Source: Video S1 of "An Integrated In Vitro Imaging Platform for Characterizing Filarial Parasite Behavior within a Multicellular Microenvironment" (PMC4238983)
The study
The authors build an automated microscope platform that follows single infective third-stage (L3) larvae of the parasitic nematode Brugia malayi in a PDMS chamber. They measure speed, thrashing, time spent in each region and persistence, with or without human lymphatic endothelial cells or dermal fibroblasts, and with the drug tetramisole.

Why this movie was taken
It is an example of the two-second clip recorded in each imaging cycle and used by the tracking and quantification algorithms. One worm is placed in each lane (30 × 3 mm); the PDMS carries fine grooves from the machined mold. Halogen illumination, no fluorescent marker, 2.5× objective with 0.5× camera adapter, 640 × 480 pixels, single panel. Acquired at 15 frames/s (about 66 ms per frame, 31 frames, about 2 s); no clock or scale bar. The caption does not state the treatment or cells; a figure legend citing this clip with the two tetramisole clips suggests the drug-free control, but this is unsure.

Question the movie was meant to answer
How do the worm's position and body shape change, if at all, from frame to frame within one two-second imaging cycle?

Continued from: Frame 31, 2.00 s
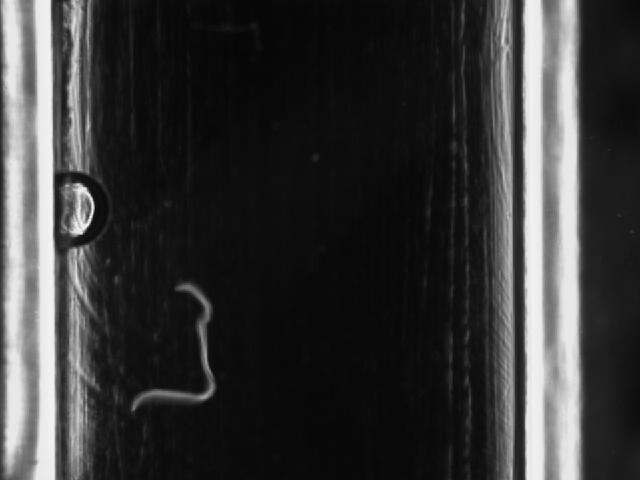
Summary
A *Brugia malayi* L3 bends by contracting opposing longitudinal muscle bands against its pressurised body cavity and elastic cuticle. The movie shows the bends; the muscle activity behind them is inferred. The larva thrashes throughout the two seconds, with different segments often bent in opposite directions. The mid-body crosses over within two to three frames at 0.07-0.20 s, swings back by 0.33 s, and repeats irregularly, at about 3 beats per second at first and nearer 2 per second over the whole clip. After the first few frames, most bends move along the body from lower to upper end. Outward bends climb from mid-body to the upper quarter at 0.47-0.73 s and to the upper end at 0.87-1.27 s. The clearest one forms near the lower tip at 1.07-1.13 s, weakens at 1.53-1.60 s while most of the body swings together, strengthens again, and reaches the upper end by about 1.80 s, a pace of roughly 1.5 mm/s along the body. Another is climbing when the clip ends. The body as a whole shifts about 0.3 mm along the lane, lower end first.

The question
The movie answers clearly for shape and reasonably for position. Body shape changes in every interval described, as the unlike postures at 0.00, 0.33, 1.00, 1.53 and 2.00 s show. Position changes much less. The middle of the body wanders by about 0.1 mm with no net gain until about 0.87 s, then moves toward the lower end at roughly 0.2 mm/s, totalling about 0.3 mm by 2.00 s. The similarly extended bodies at 0.33 and 1.53 s agree: both ends lie about 0.1-0.2 mm further along the lane at 1.53 s. Single intervals are often dominated by folding, so the shift shows best over many frames. The stage did not move, but no free particle shows whether the fluid did. Blur and 15 frames per second limit exact wave tracking, and one clip cannot show a drug or cell effect.

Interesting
First, the waves run mostly one way, from lower to upper end, with exceptions. In the first few frames direction is unclear, at 0.93-1.00 s bends grow almost in place, and at 1.53 s and 1.87 s whole-body swings or an extra curl disturb the series. The larva may mix swimming waves with thrashing, or sparse sampling may hide travel. I am fairly confident of the main direction, less so of a true change of motor pattern. Filming at 100 frames/s or more and mapping curvature along the body over time would test it.

Second, most of the shift follows 0.87 s, when lower-to-upper waves are clearest, and it runs opposite to the waves, as undulatory swimming predicts. That would make the lower end the head if the larva swims forward. My confidence is moderate for propulsion and low to moderate for the head, because the tips are not resolved and a nematode can swim backward. Identifying the head at higher magnification and tracking passive beads or immobilised larvae would separate swimming from flow.

Third, the crisp body at 2.00 s looks shorter, about 1.3 mm against 1.5-1.6 mm in other crisp frames such as 1.00, 1.27, 1.33 and 1.47 s, and it has a small kink below its upper hook. Because the longer frames are crisp too, blur alone does not explain this. The larva probably bends partly out of the imaging plane, so two-dimensional tracking could underestimate its bending. My confidence is moderate, from a single frame. Simultaneous side-view imaging or a shallower chamber would test it.

